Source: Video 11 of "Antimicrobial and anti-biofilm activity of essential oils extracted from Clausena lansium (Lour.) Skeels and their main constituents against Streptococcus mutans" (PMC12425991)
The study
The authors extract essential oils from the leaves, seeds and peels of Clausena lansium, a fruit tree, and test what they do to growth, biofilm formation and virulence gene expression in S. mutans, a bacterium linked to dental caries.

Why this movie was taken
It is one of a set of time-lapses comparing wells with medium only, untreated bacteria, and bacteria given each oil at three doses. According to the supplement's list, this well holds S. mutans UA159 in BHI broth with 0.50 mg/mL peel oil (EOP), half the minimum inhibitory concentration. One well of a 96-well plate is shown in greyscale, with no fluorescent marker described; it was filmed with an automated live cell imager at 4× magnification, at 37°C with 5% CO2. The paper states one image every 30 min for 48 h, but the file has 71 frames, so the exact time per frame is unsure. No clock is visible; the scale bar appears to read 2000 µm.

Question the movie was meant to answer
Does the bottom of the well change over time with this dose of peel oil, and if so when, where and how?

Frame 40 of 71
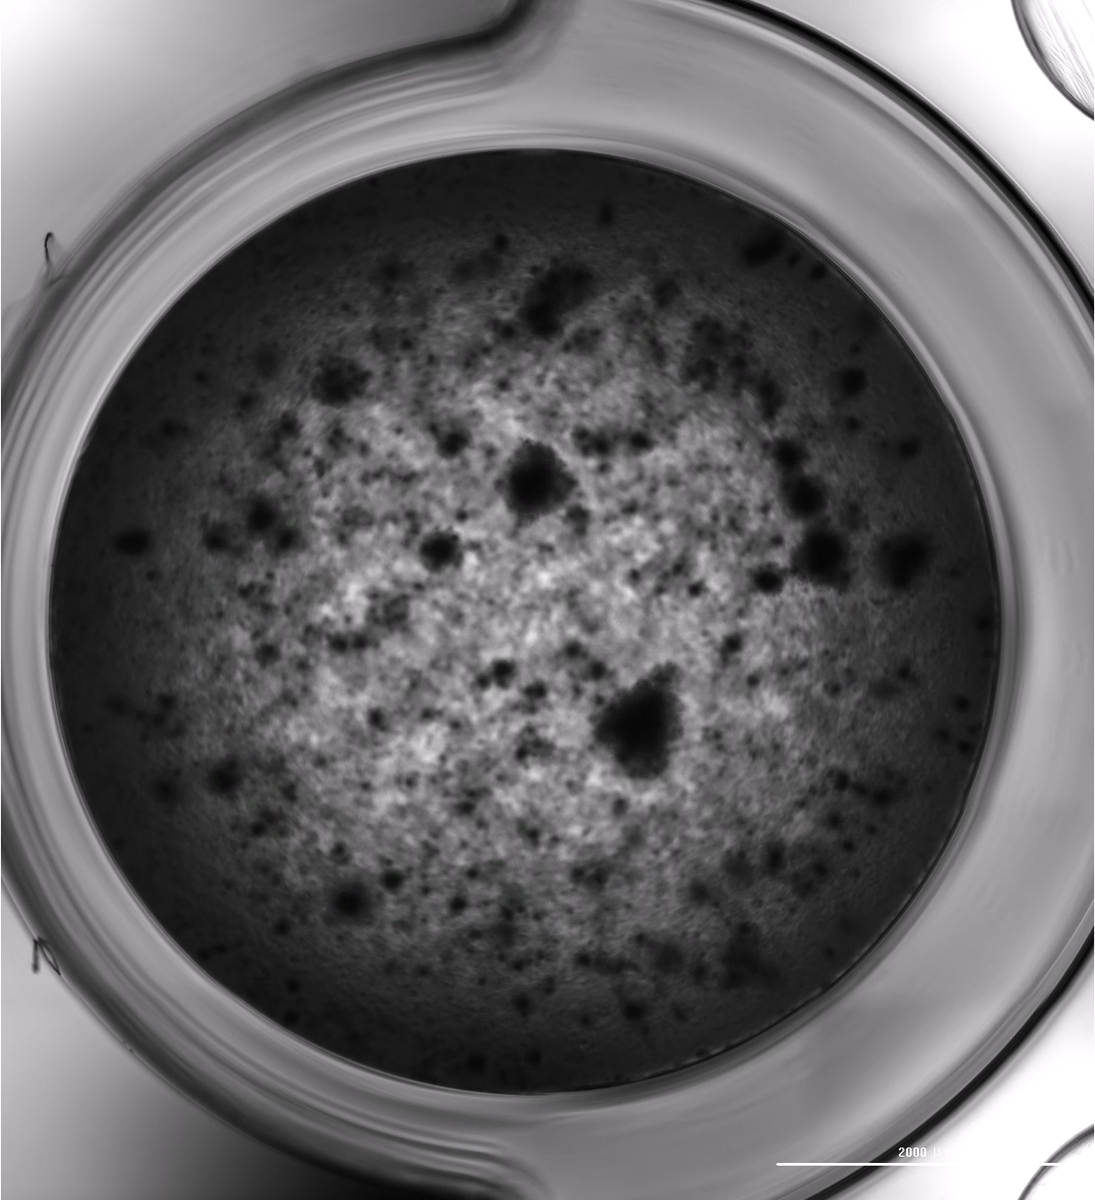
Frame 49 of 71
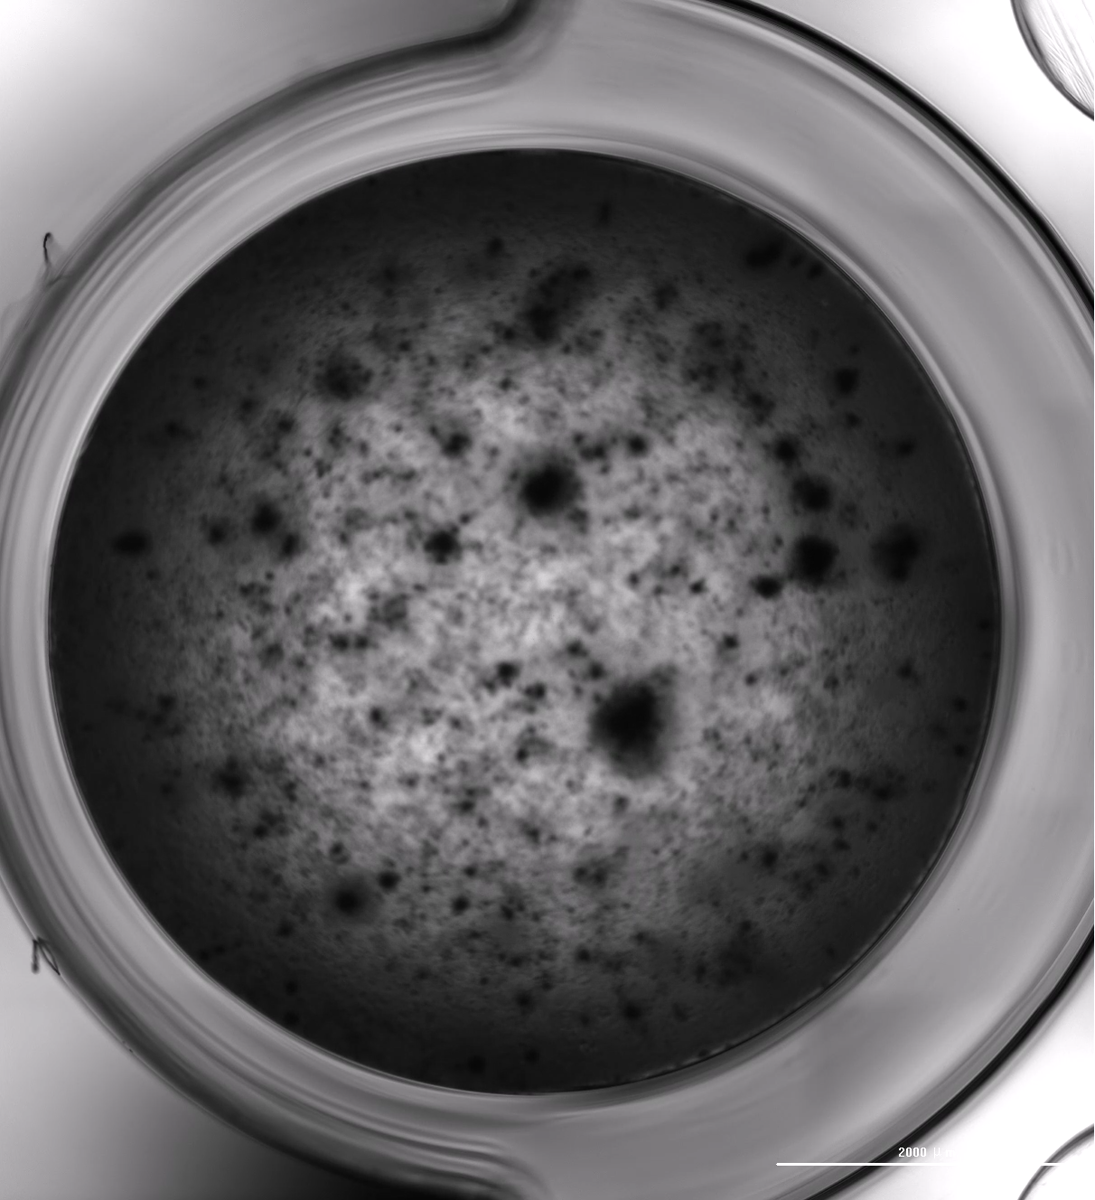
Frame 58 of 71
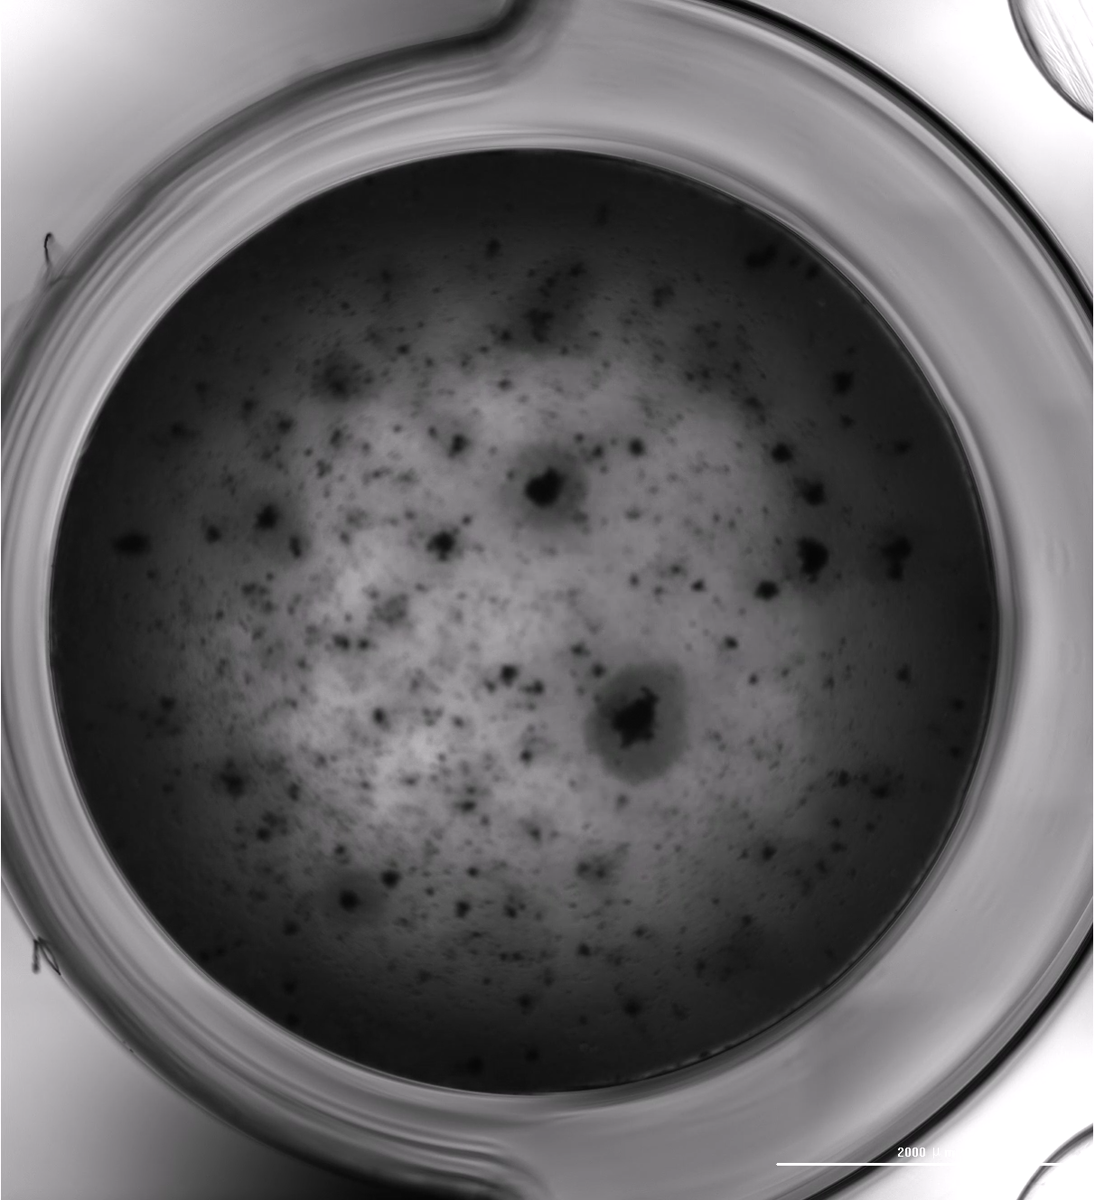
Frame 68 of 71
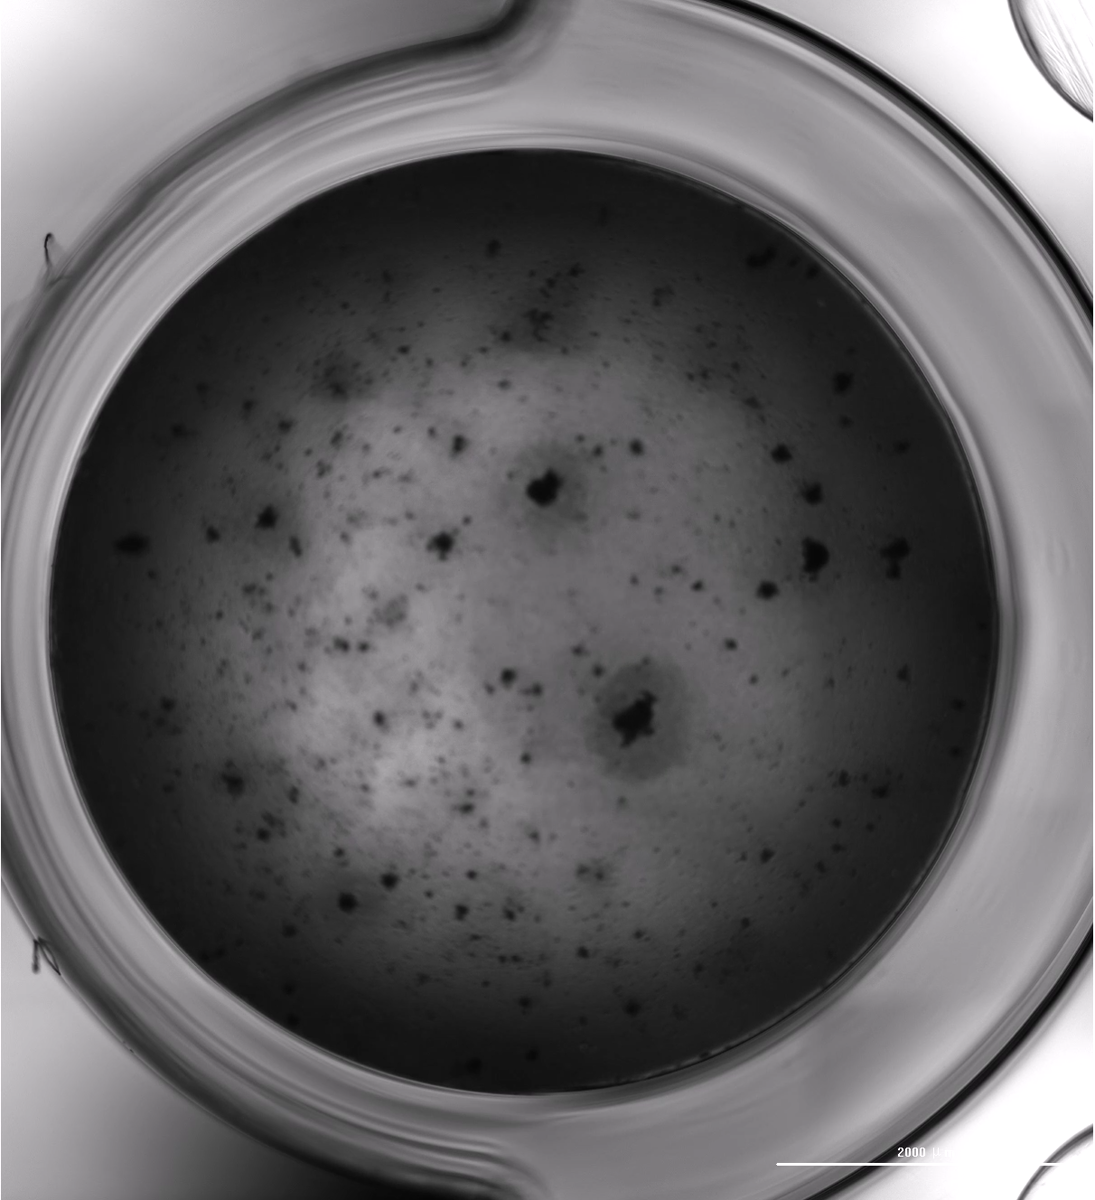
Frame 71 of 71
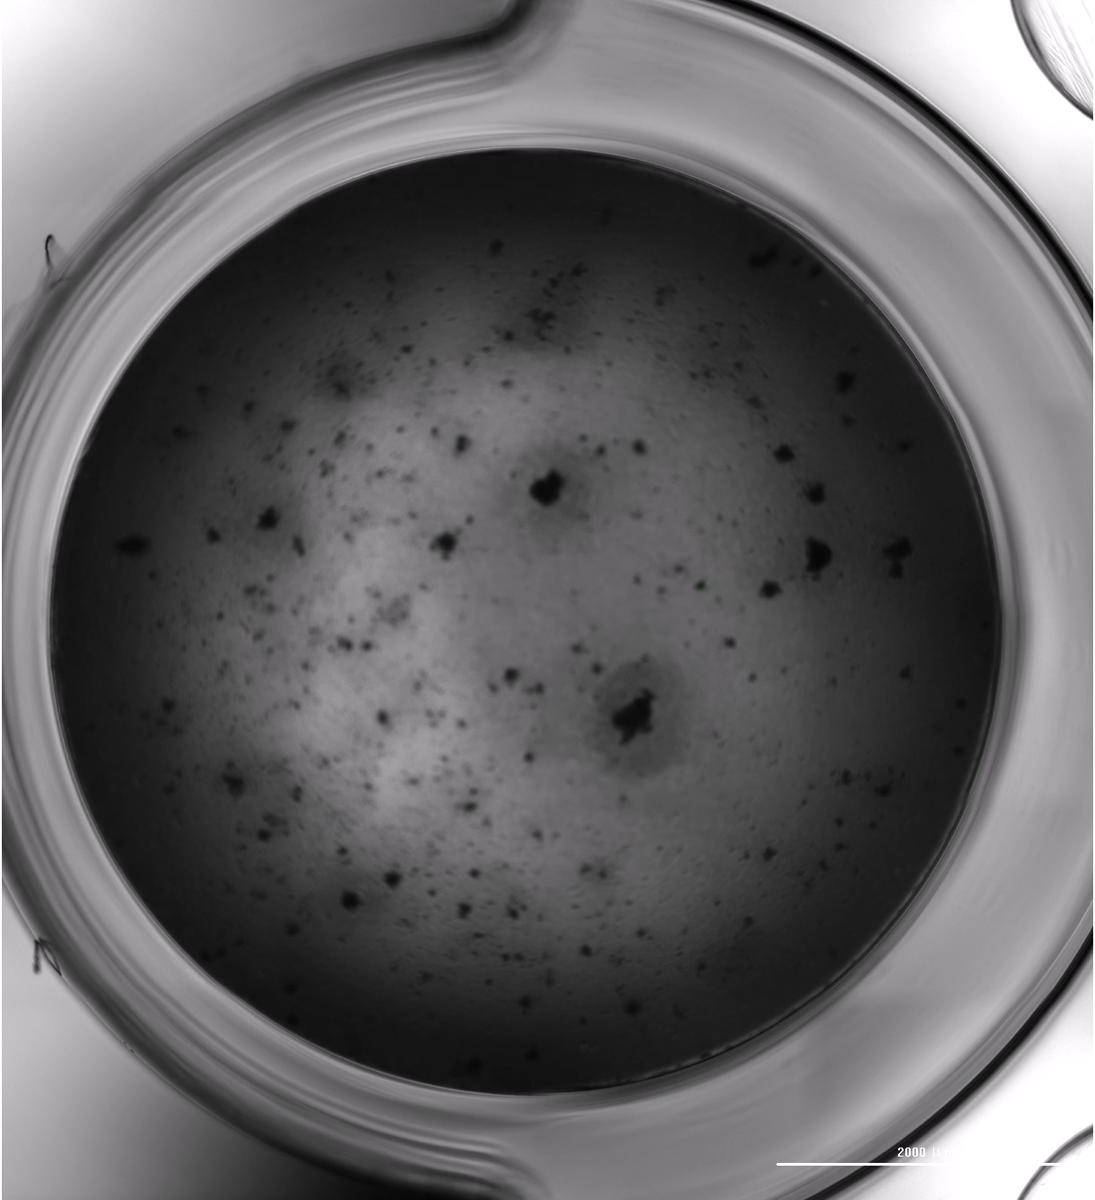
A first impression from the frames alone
A dense aggregate becomes a jagged opaque core inside an evenly translucent halo with a definite outer edge. Seen: granular edges soften from about frame 45, the flank away from the well centre turns translucent first, and by frames 53 to 57 a rounded halo extends beyond the old angular footprint. It then keeps its outline to frame 71 while the core keeps thinning inside it. The aggregate above centre forms only a faint, blurred halo around a heart-shaped core. Inference: freely shed cells should make a graded cloud, so an edge that spreads and then stops suggests a cohesive material. Candidates are a slumped sheet of chains, matrix left after cells lyse or leave, or oil held in the aggregate and spreading on the floor. The background predicts slower growth or less biofilm, not conversion into two phases. Halo definition seems to follow aggregate size.

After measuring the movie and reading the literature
One bacterial clump loosens into halo and core
In one well of tooth-decay bacteria given a low dose of peel oil, the biggest grainy clump softens late in the film into a smooth see-through disc around a small dark core; clumps in a seed-oil well soften in a similar way but their discs blend away instead of keeping an outline.

What is untested comes first: the movies have no focal series, stain or viability measure, and the oil-free well is almost black. The halo's material, its trigger and any need for oil cannot be settled here.

What the first reader saw is real in one clump. The largest aggregate grows from a speck at frames 5-9 to a grainy opaque mass by frame 33. From about frame 45 its grain softens, the flank away from the well centre turns grey, and by frame 57 a jagged core sits in a smooth disc. Outlined area goes from 6872 px at frame 37 to 9741 at 57, then holds (overlap 0.91 with frame 71); the opaque core shrinks from 3740 to 1092 px. The gain is somewhat inflated because the outline takes in a neighbouring spot. The disc is flat with an edge about 14 px wide. The second aggregate is graded and its outline could not be isolated. So the stable, bounded halo is 1 of 2 aggregates here.

The softening is wider than that clump. Floor texture drops from 0.226 at frame 35 to 0.081 at 71, while mean floor absorbance stays between 0.72 and 0.80. Around the clump the centre loses absorbance while its outer ring and the wider neighbourhood gain. This fits loosening, slumping and some shedding. Against a simple redistribution, absorbance dips by about 9% at onset and then rises, so some loss and some regrowth may be mixed in.

Other wells support the softening but not the stable halo. In Video 8 (seed oil) grainy clumps become smooth discs with dark flecks at frames 47-51, but the one measured disc loses its edge by frame 55 and merges. In Video 5 (leaf oil) the largest clump starts to smooth in the last frames. Videos 10 and 7 show none by their end. The bounded halo therefore repeats in 0 of 5 opened movies.

I tested whether the core is the oldest part: it failed its rotated-shape control in 2 of 3 clumps.

The paper's Figure 2 prints the before and after states of this well; its text does not mention clumps, halos or dispersal. Late detachment of ageing S. mutans biofilm is known (PMC9431626) and microcolony dispersal has been filmed in other bacteria. What is left as new is one time course of a clump parting into core and flat halo. A focal series, stains and a slow-growing oil-free well would decide it.

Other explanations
(1) Cells lyse or leave and residual matrix makes the halo: 17%. For: smooth texture; the dip in absorbance at onset; S. mutans autolysis and eDNA release are known (abstracts). Against: absorbance around A ends higher than at onset (0.969 to 1.115); Video 8 discs expand and merge into a dark layer. Minority lysis as trigger is not excluded.
(2) New growth of looser cells around an old clump: 13%. For: outline area grows about 40-50%, absorbance rises after frame 49, Video 8 discs enlarge quickly at 46-50. Against: much of the halo appears inside the former opaque footprint as that turns translucent (a check contours).
(3) Oil released from the clump and spread on the floor: 4%. Against: softening also with chemically different seed oil; A grew from a speck at frames 5-9, unlike a droplet. Oil-laden cells are not excluded; no lipid test exists.
(4) Defocus or shadow of material above the floor: 6%. Against: crisp core and neighbours, flat plateau, held outline. For: no focal series, so a layer hanging just above the floor remains possible.

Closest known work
Nearest opened: PMC9431626 (passages): ageing S. mutans biofilms shed material, with amyloid in the nonadherent fraction of 5-day cultures. Same: species and late loosening. Differs: endpoint fractions, days later, no oil. Left as new: the time course of one grainy aggregate turning into a core within a flat halo.
PMC13251385 (passages): low-magnification brightfield time-lapse of microcolonies growing, peaking and dispersing (V. cholerae), and of S. pneumoniae microcolonies; warns that planktonic scattering homogenises the image, which also bears on our contrast measure. No bounded halo in the passages read.
PMC5383330 (passages): lactate triggers synchronised dispersal of Neisseria microcolonies; other organism, a lead only.
Not opened, abstracts only: PMC8459498, Pseudomonas biofilm part that fails to disperse; PMC12211075, PMC10308232, PMC9377233, S. mutans autolysis; PMC7687742, loosening of streptococcal biofilm by vizantin.

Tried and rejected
Core equals oldest part: promising in a check, failed its rotation and mirror control in 2 of 3 aggregates. The core's best match is also displaced, 24 px for A and 30 px for B. Oil droplet or fixed particle as nucleus: both clumps grow from specks. Drift and display rescaling as cause: not supported. Halo definition following aggregate size: not testable with two usable clumps. Stable halo as a general feature of oil wells: not repeated (0 of 5). Untreated well as negative control: rejected, floor grey about 11-19 and a sheet edge appears by frame 50. All 40 calls are used, so no further test could be run for this revision.

